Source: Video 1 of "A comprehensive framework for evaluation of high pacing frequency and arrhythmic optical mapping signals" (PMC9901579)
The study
The authors optically map electrical activity in coronary-perfused sheep ventricular wedges, and build an automated, activation-time-based way to analyse signals during fast pacing and arrhythmia.

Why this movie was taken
It shows the example recording used to illustrate the signal processing. The endocardial surface of a right ventricle wedge was stained with the voltage-sensitive dye Di-4-ANEPPS, with contraction blocked by blebbistatin. It was paced at 2 Hz; 220 ms after the last pulse an 80 V shock was applied between two parallel line electrodes to try to induce arrhythmia. The movie is a computed map, not raw fluorescence: colour is the instantaneous phase of each pixel's signal (Hilbert transform), from 0 (dark blue) through cream (about 3) to 6 (dark red). By the authors' convention, phase above π coincides with and encompasses action potential upstrokes. Pale area outside the tissue is masked background. Axes are in mm; the camera ran at 1 kHz with 0.7 mm pixels. No clock is shown; the playback interval, the part of the recording covered and the tissue orientation are not stated.

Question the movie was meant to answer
How does electrical phase change across the mapped surface over time, and is there any spatial pattern to it?

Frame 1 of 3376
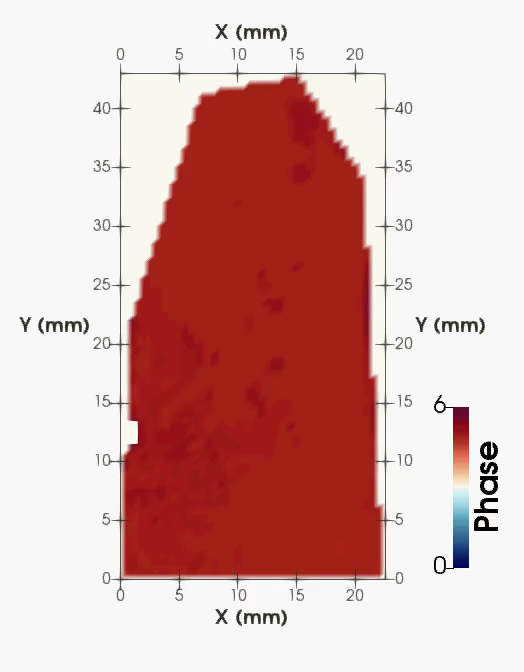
The tissue is the endocardial face of a sheep right ventricular wedge, a sheet of myocytes joined by gap junctions and kept alive through its coronary supply. In each cell, sodium channels drive the upstroke, calcium current sustains the plateau and potassium currents repolarise it. Current passing through the junctions excites the next cells, so activation normally spreads as a wave, faster along the fibres and, in many hearts, through subendocardial Purkinje fibres. Di-4-ANEPPS reports membrane voltage, and blebbistatin uncouples contraction so that motion does not mimic it. The experiment asks whether a shock 220 ms after a paced beat, when some cells may still be refractory and others excitable, can break this order into re-entry.

At this moment nearly the whole surface shares one late phase, a little above 5, within the half-cycle that includes the upstroke. Phase gives position in a cycle rather than voltage, so this shows synchrony but not that every cell is depolarised. No wavefront or phase singularity is visible. Slightly more advanced patches, densest beside the notched edge, may mean small timing differences or weaker signals. The uniformity fits an organised, probably paced rhythm, although Hilbert phase is least reliable at the start of a record.

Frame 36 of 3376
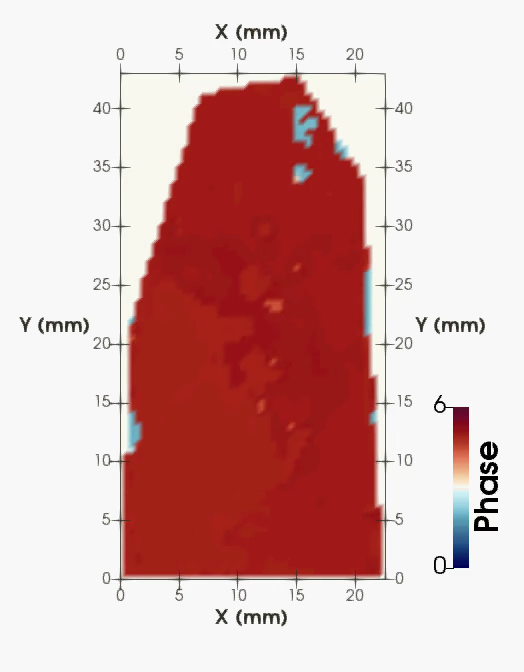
The wedge is probably resting, because nearly every myocyte holds one late phase and no wavefront passes. Phase across the tissue stays within about 0.1 of 5, which fits cells held near rest by inward-rectifier potassium current. A faint lead of that size fades first beside the notched edge and then farther across the wedge. It is far too small to be an action potential: no region reaches the end of the cycle or leaves the upstroke half-cycle together.

Scattered specks behave differently. They fall abruptly to about 2, then climb back past π, those nearest the notched edge first, the central ones next, with those near the narrow end still low. They make up only about 2–3% of the surface and their neighbours do not follow, although gap junctions should make neighbouring myocytes fire together. Weak signals, or the Hilbert transform settling at the start of the record, explain them better than excitation. Their order could carry a trace of an earlier beat's recovery, but that is a guess.

The "notch" now carries phase values, so it was not missing tissue. No rotation is visible.

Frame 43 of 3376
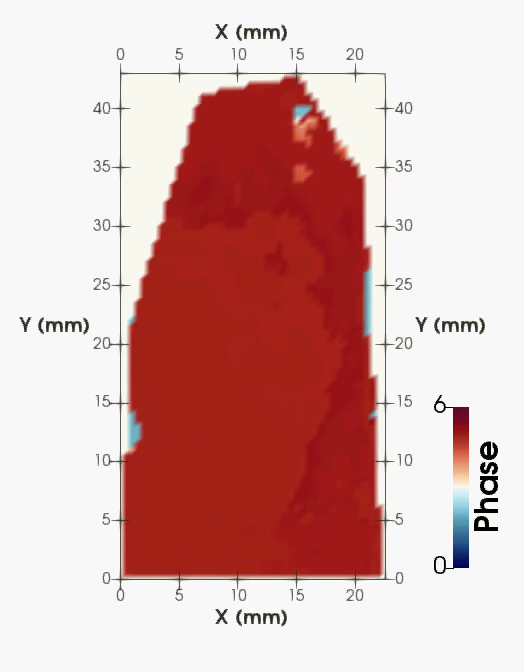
The myocytes remain at rest, and the last small differences between them are fading. The region at exactly the resting phase grows by several millimetres, toward the narrow end and toward the margin opposite the notched edge. The border it crosses marks a step of only about 0.1 in phase, so it is not an activation front and gives no conduction speed. Either the end of an earlier beat's repolarisation or the phase transform settling near the start of the record could produce it.

The low specks near the narrow end now climb toward π, as the central ones did before them. They still recruit no neighbours, which in coupled muscle argues against firing. Low values beside the notched edge and along the opposite margin persist without change, so these are probably weak edge signals.

No rotation or wavefront appears.

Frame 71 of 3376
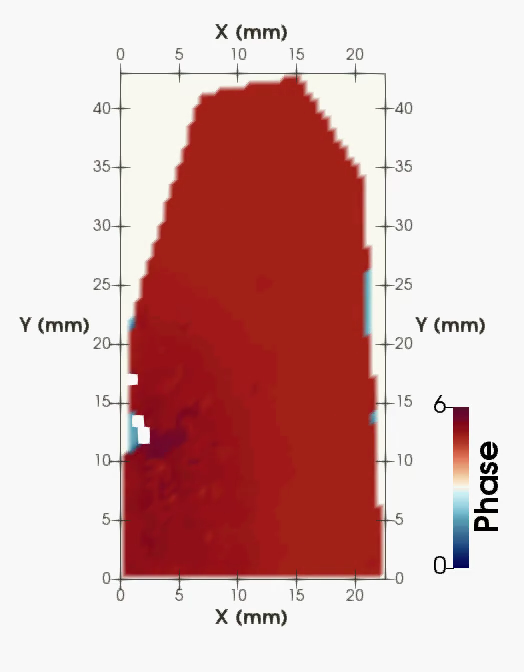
The wedge finishes settling into uniform rest, and then myocytes beside the notched edge begin to move on, probably at the start of a beat. By mid-interval the faint differences have gone, the last low specks near the narrow end have caught up, and almost the whole surface sits at phase 5.

Phase then rises beside the notched edge, locally to about 5.5, and the advance grades outward across the broad end while the narrow end and opposite margin do not change. Because rest precedes it and the change accelerates locally, this fits sodium channels beginning to open near a pacing site at or beyond that edge. Phase is not voltage, however, so the exact moment of the upstroke cannot be read from it.

New white squares beside the notched edge lie along the persistently low edge signals. They probably mark values beyond the scale at the end of the cycle, not singularities, because nothing rotates around them.

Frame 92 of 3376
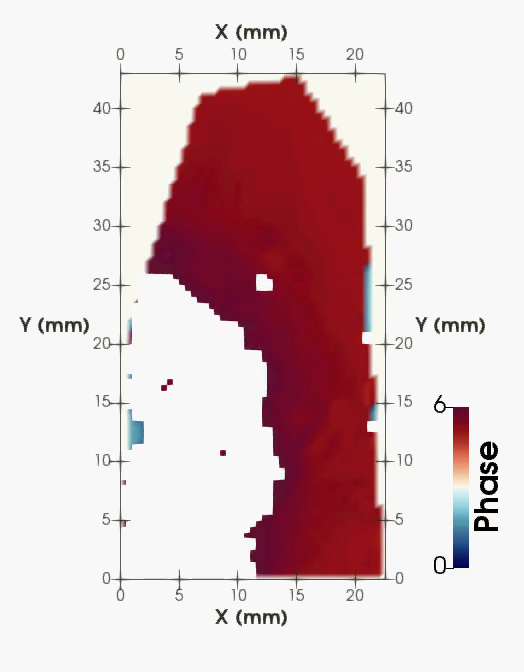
A beat is now sweeping the wedge: myocytes near the notched edge fire first, and neighbours follow in order. Phase there climbs past 6 and goes white, first in scattered clusters, then as one continuous oblique front covering about half of the broad end. Cells still near 6 border it, while the narrow end and opposite margin lag near 5.3. Local phase accelerates just before turning white, as expected when sodium channels open and current passes through gap junctions to the next cells.

The front's smooth curve points to a single source at or beyond the notched edge, so the rhythm looks organised and probably paced. No rotation is visible.

White is probably phase beyond the scale at the wrap between the end of one cycle and the start of the next. A few dark pixels left behind the front, and the low edge pixels, are more likely weak signals than cells that failed to fire.

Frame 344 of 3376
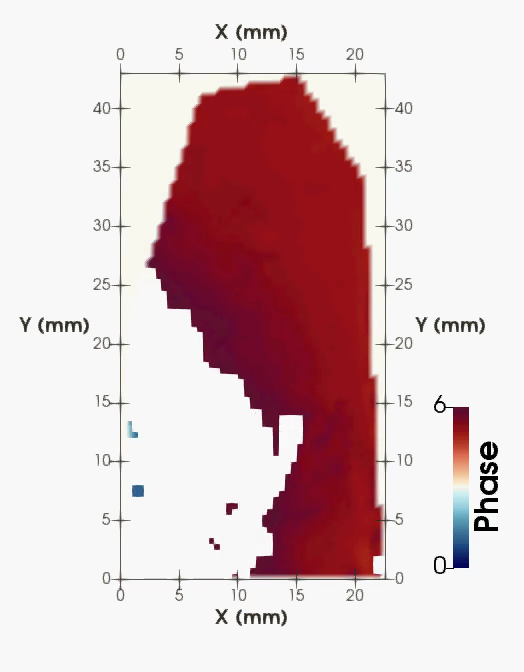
One whole beat has passed and a second is now sweeping the wedge along the same route. The first front reached the narrow end and opposite margin last. The myocytes then shared a long plateau near phase 2, and repolarised in broadly the order they had fired: π was crossed beside the notched edge first and at the narrow tip about 30 frames later. All then rested near phase 5 with almost no change. Two pauses separated by faster climbs fit plateau, where calcium current balances potassium current, and diastole, where inward-rectifier current holds cells at rest.

Now cells beside the notched edge advance again, and within a short run of frames a wrap front covers much of the broad end. Repeated entry from that side fits one fixed pacing site feeding current through gap junctions, though the electrode is not visible. The climb past 6 therefore marks the sodium-driven upstroke.

During the first recovery, specks near the notched edge crossed π ahead of their neighbours, and a small patch wraps just ahead of the present front. Noise is likelier than local early firing. No rotation is visible.

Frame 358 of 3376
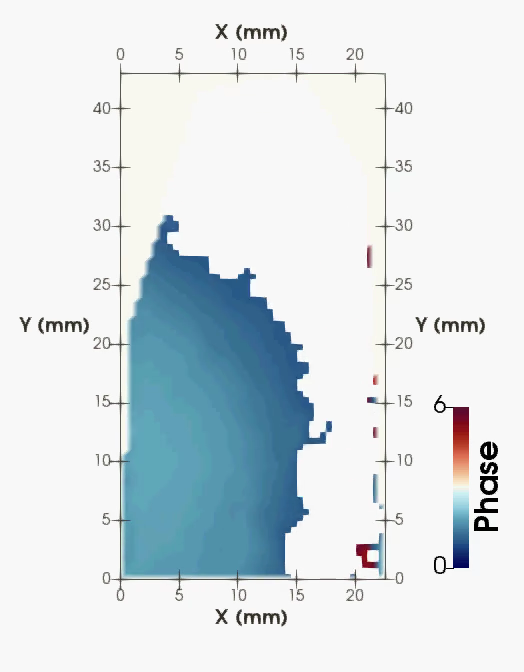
The beat has now activated almost the whole wedge, and the myocytes excited first are already well into their action potentials. The wrap front runs on through the narrow end and the opposite margin, last to be reached, leaving only stray edge pixels late in the cycle. Behind it, phase reappears near 1 beside the notched edge and that region expands across the broad end, keeping roughly the front's oblique, curved shape. These cells have left the authors' upstroke half-cycle, so they are probably in the plateau, with calcium current balancing potassium current; phase cannot show that they have begun to repolarise.

Phase is most advanced beside the notched edge and grades smoothly outward, so it mainly records time since local activation from a source at or beyond that edge. The intervening white band probably hides the peak and early plateau. With no excitable tissue evident ahead, the wave should die out at the boundaries, and no rotation appears. Mixed phases at the opposite margin probably reflect weak signals.

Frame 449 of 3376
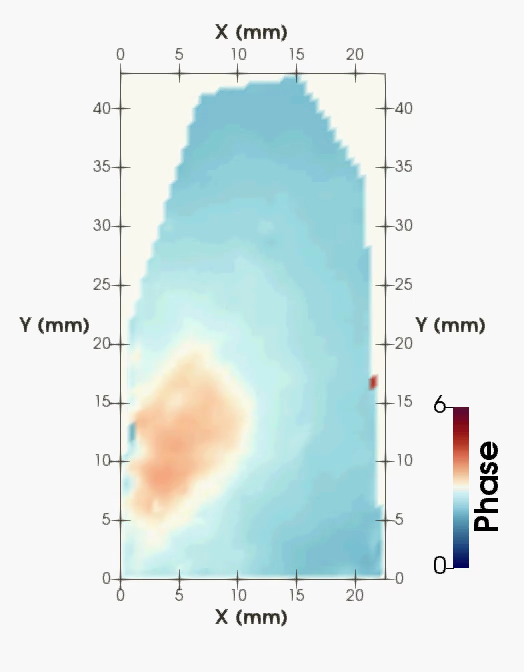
The myocytes that fired first are now leaving the plateau and repolarising first. After the activation wave has crossed the narrow end and opposite margin, the wedge settles near phase 2 and differs little from place to place. This long pause fits a shared plateau, with calcium current balancing potassium current. A slight lead then builds beside the notched edge, and phase there climbs gradually past π in a patch about 10 mm across, while the narrow end and far corner stay close to 2.

Crossing π here is unlikely to be a new upstroke, because the rise is slow and graded; more likely delayed-rectifier potassium current is outweighing falling calcium current. The early region matches the earliest activation, so recovery probably follows activation order, though locally shorter action potentials could contribute. If the two wrap fronts were consecutive 2 Hz beats, each frame spans about 2 ms and π is crossed roughly 230 ms after activation, plausible for sheep ventricle. No rotation appears.

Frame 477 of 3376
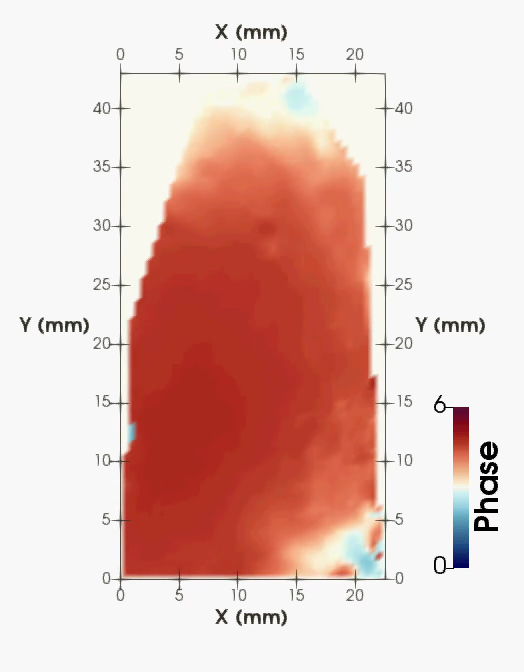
Repolarisation is now sweeping through the wedge as an ordered sequence, and the myocytes that began it are probably almost back at rest. The π contour spreads from the patch by the notched edge toward the opposite margin and the narrow end, over roughly 20 mm. Behind it, phase climbs quickly to about 4.5, then slows near 5, as expected when delayed-rectifier and then inward-rectifier potassium currents bring cells to diastole.

Only the narrow tip and the broad-end corner opposite the notched edge, both activated late, still lag. The corner lags as a coherent area, so late recovery probably contributes there along with the weak signals I blamed earlier.

Recovery takes more frames to cross than activation did, so action potentials may last longer in late-firing regions, though contours of a slow signal can exaggerate this. Such a gradient briefly places excitable cells beside refractory ones, which a shock could exploit, but no shock response or rotation appears here.

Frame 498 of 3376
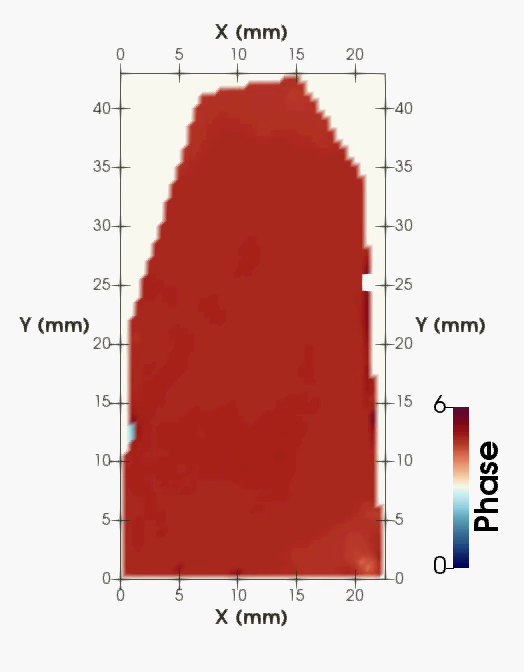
The wedge is completing repolarisation, and nearly all its myocytes are now back in diastole. The narrow tip, still near π before, climbs quickly and then slows as it joins the rest near 5. The broad-end corner opposite the notched edge catches up last, with only a faint lag left. Delayed-rectifier potassium current has probably finished its work, and inward-rectifier current now holds cells near rest. The convergence shows that this beat's spread in recovery was temporary, although slow phase change in diastole also hides remaining voltage differences.

At the tentative 2 ms per frame, full recovery comes about 300 ms after activation, leaving roughly 200 ms before the next 2 Hz beat. A shock at 220 ms would therefore fall while recovery was still uneven, but none is evident here.

A few pixels along the margin opposite the notched edge run ahead and wrap, yet their neighbours do not follow. Weak edge signal explains this better than an ectopic beat, since recovered, coupled tissue should propagate one.

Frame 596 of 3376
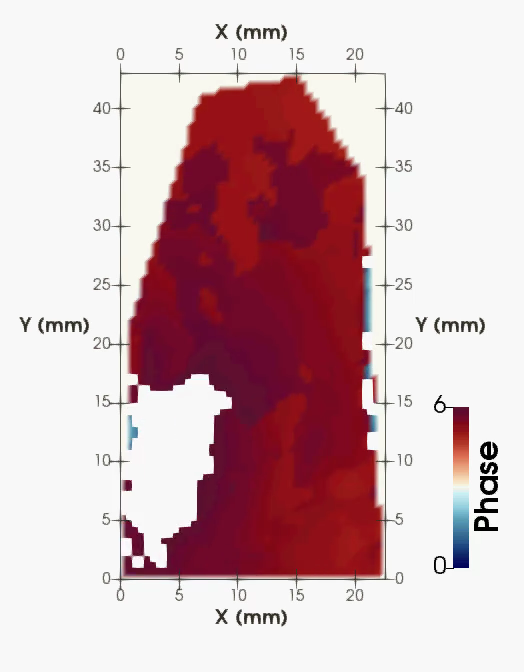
The wedge has rested through diastole and a third beat is now starting from the same side. Its myocytes sit almost uniformly near phase 5, presumably held near rest by inward-rectifier potassium current. A small area a few millimetres inside the notched edge then advances, and the wrap front now covers about 8 by 15 mm there, while the far corner and narrow tip lag. Successive fronts are about 250 frames apart, which supports steady 2 Hz pacing at roughly 2 ms per frame, with sodium-driven upstrokes spreading through gap junctions.

Irregular patches toward the narrow end also approach 6 ahead of the front. They could mark Purkinje or deep breakthroughs, but phase creeps up there over some 30 frames. Working myocytes rarely depolarise slowly in diastole, so filtering and the Hilbert transform, which draw on later samples, probably contribute.

The stray pixels along the opposite margin recruited no neighbours, supporting weak signal over ectopy. No rotation or shock response is visible.

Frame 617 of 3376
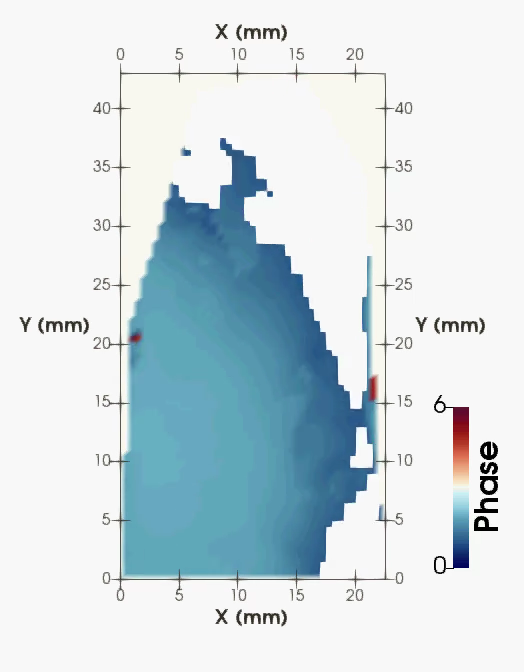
The third excitation has now swept the whole wedge, and the myocytes beside the notched edge are already in their plateau, where calcium current roughly balances potassium current. The wrap front reaches the narrow end and the far broad-end corner last, as before, so sodium-driven upstrokes probably spread from the same pacing site through gap junctions.

At the tentative 2 ms per frame, the front covers about 27 mm from the notched side toward the narrow end at roughly 0.7 m/s, and the boundary where phase reappears follows at about the same pace some 30 ms behind. Conduction straight across the wedge looks somewhat slower, about 0.4–0.6 m/s, which could reflect fibre direction, though patchy early phases make this beat harder to time than the last.

The patches toward the narrow end that crept toward 6 early do not leave the white band first; the lagging strip between them does. This weakens the idea of early Purkinje breakthrough and favours differences in signal shape or processing. No re-entry is visible, and isolated late edge pixels beside plateau tissue still look like weak signals.

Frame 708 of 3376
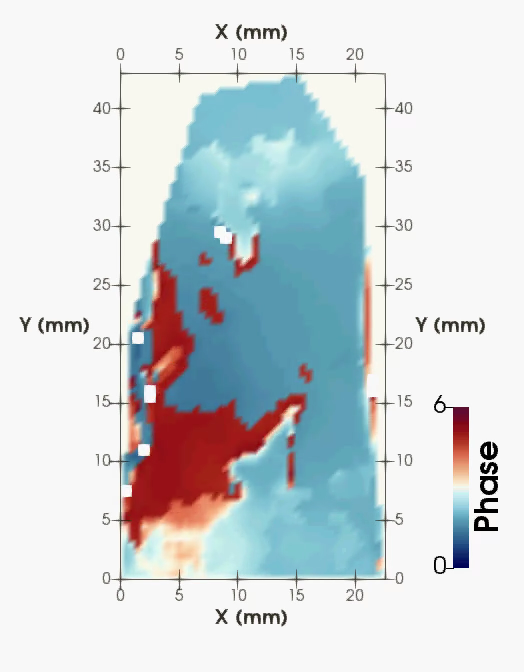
The shock has probably just struck, because repolarisation has lost its order and neighbouring myocytes now follow different courses. After a uniform plateau, phase begins rising inside the notched edge, as in the previous beat. A sharp boundary then cuts through this recovering area. Cells on its broad-end side race past π to about 5.5, faster than before, while those on the narrow-end side fall back toward 1.2. At the tentative 2 ms per frame this comes about 200–220 ms after activation, close to the stated shock time, so the third beat was probably the last paced one.

Cells recovered enough to reopen sodium channels probably fire again, while more refractory neighbours are re-depolarised or held in plateau by shock current. The phase transform may exaggerate the boundary, splitting similar signals and smearing the response earlier in time.

Nearly all phases meet at the tip of the advanced strip, a candidate singularity, but no rotation is yet visible. The white squares lie mostly along weak edge signals and remain ambiguous.

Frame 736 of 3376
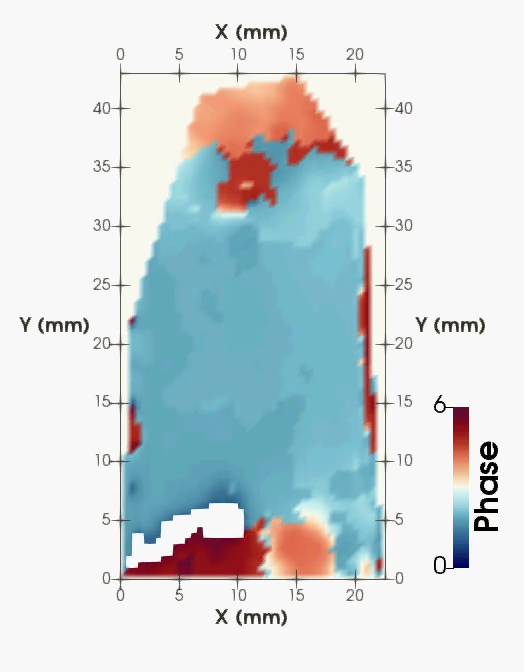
The shock has probably launched a new excitation from the re-depolarised central region, which is now running into tissue that has just recovered toward the broad end. The wrap front appears along the former sharp boundary and travels about 8–10 mm, at a tentative 0.25–0.3 m/s. That is slower than the paced beats and in a new direction, as expected if sodium channels have only partly recovered, though fibre direction could contribute. Behind it, cells settle near phase 2, probably in plateau.

The earlier boundary and advanced strips have nearly merged with their neighbours, so the phase transform probably exaggerated their contrast; the candidate singularity at the strip tip did not persist. Another has taken its place: the front has one free end, in the broad end about midway across the wedge, and all phases meet there in successive frames. On its far side the corner opposite the notched edge has not yet been entered. A broken wave with a free end is the starting point of re-entry, but no turn has been completed.

The narrow tip and a broad-end patch beside the front advance to about 4, so they are probably repolarising next to depolarised tissue.

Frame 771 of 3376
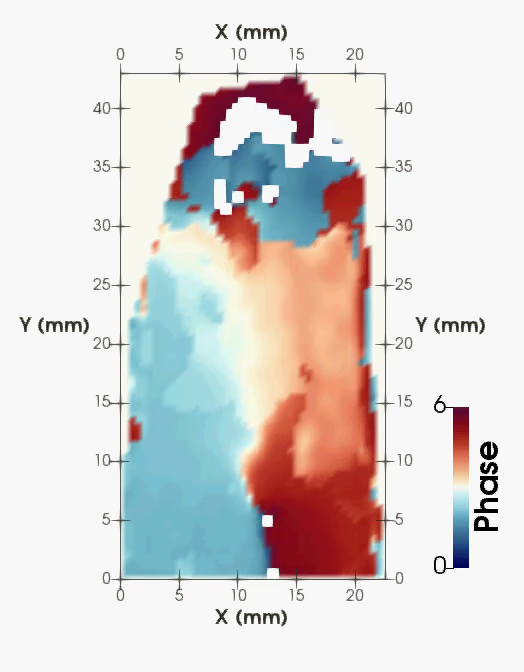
The broken wave now pivots about its free end, because excitation fires some tissue while nearly halting elsewhere. The broad-end front has finished its half, but its flank against the recovering corner creeps only about 2 mm, although those cells soon pass phase 5. At the tentative 2 ms per frame that is roughly 0.02–0.04 m/s, too slow for ordinary propagation. Functional block is likely, probably from sodium channels still inactivated, or from too little gap-junction current to excite them. All phases keep meeting at the end of this stalled flank, at nearly the same place as before.

Toward the narrow tip, wrap patches linger at the base while the tip recovers past 5. A front then advances a few millimetres into it, consistent with delayed, slow conduction into newly excitable cells.

Meanwhile the corner's side of the central tissue repolarises, with π spreading inward from that margin, while the other side stays near 2. Tissue ahead of the stalled flank has therefore recovered and could let the wave turn back, but no circuit has closed. Other phase meeting points around the abrupt strips near the narrow end come and go, so processing probably contributes to those.

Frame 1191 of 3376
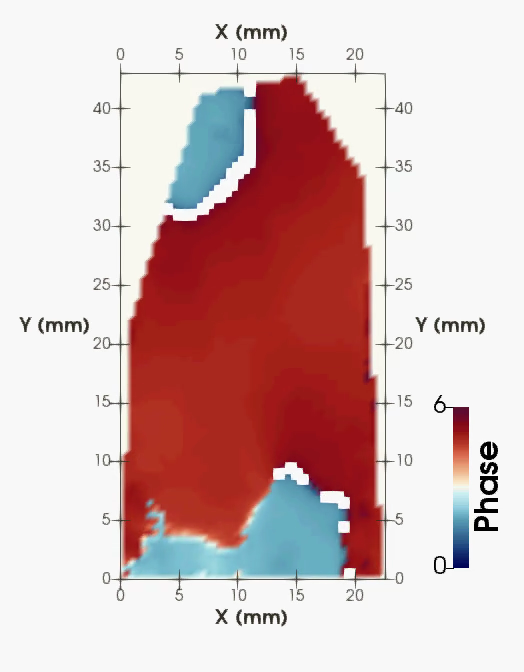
The broken wave has become a re-entrant circuit that closes on the mapped surface. Soon after its flank stalled, excitation crossed slowly into the recovered corner opposite the notched edge, ran up that margin, spread across mid-wedge, came down the notched side and reached the broad edge. There it crept back into the corner, which had recovered in the meantime. The corner has fired about once every 94 frames since the first lap of about 114, roughly 190 ms at the tentative 2 ms per frame, so action potentials have shortened.

All phases meet in the broad end, about midway across the wedge, in nearly every frame, and early cells lie beside late ones along a line from there to the broad edge. Block along that line is probably functional: the broad-edge tissue needs about 50–90 ms to excite the corner only 7 mm away, as expected from partly recovered sodium channels. In the latest cycles the slow crossing has shifted and runs from the notched side into the broad edge.

The narrow end fires on its own account, before the circulating wave arrives, first near its far margin and now on the notched side. Its waves merge with the circuit's in mid-wedge. Its cycle is slightly longer, about 97 frames, and it falls progressively behind the corner, so the two are not tightly locked. A focus, Purkinje fibres or a deep circuit could drive it.

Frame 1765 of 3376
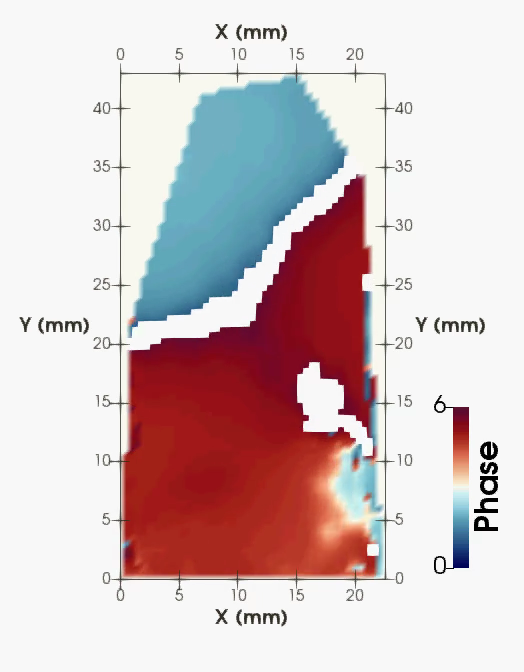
The re-entrant circuit persists, but its pivot has drifted toward the margin opposite the notched edge. About six cycles on, the point where phases meet has moved some 5–7 mm that way and is no longer found in every frame. The corner still fires about every 90 frames (roughly 180 ms at the tentative 2 ms per frame), so the rate is stable while the path changes.

The narrow-end wave now dominates the notched side. It runs down to the broad end and then turns into the broad-end corner opposite the notched edge, which fires last. That corner is still recovering when the wave first reaches its upper border, so block there probably reflects inactivated sodium channels. Once recovered, it is invaded from the side, slowly at first. Its depolarised cells then face recovered tissue across the same border, where a small spot lingers before excitation expands about 5 mm beyond it. That is the circuit's return step, through unidirectional block and slow conduction, now confined to a small area.

The narrow-end wave starts before this exit spreads, with no visible surface link, so a deep circuit or separate focus may drive it. An island firing ahead of the front on the notched side also hints at breakthrough from below.

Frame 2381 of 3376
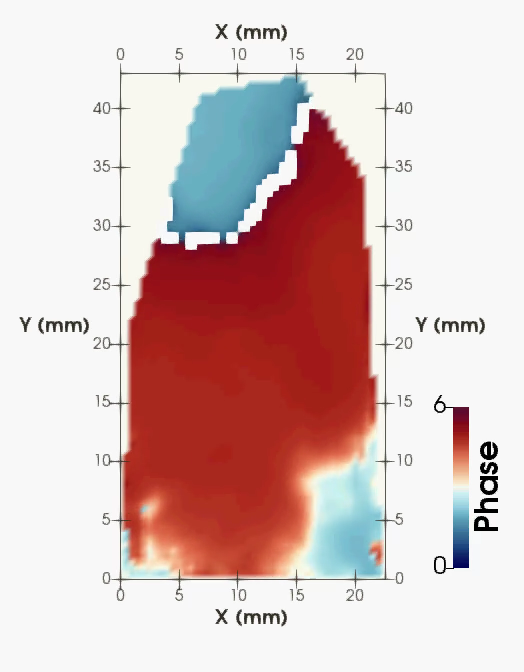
The surface circuit has ended, and the narrow end on the notched side is now the only visible source. For the first two or three beats excitation still left the broad-end corner across its upper border, close to the margin opposite the notched edge. Then the pivot reached that margin and the exit stopped; each later front comes from the narrow end and is not renewed from the corner. In models of ventricular tissue, waves from a faster source can push a rotating wave to the tissue edge, where it disappears (PMC7691998). Here the narrow end's cycle was only about equal to the circuit's at that time, so this is a possibility, not a demonstration.

In recent beats a central tongue runs ahead of the front, and in the newest one excitation first creeps a few millimetres at the narrow end. The slow start fits myocytes whose sodium channels have only partly recovered. The broad-end corner still fires last, behind a stepped border, and recovery later retraces the tongue and step. Late cells therefore recover late mainly because they fired late.

The narrow end has fired after about 80–84 frames twice running, not 90 (roughly 165 ms at the tentative 2 ms per frame), while the corner is still depolarised. It kept firing after the surface circuit was lost, so a focus or deep circuit near it probably sustains the arrhythmia.

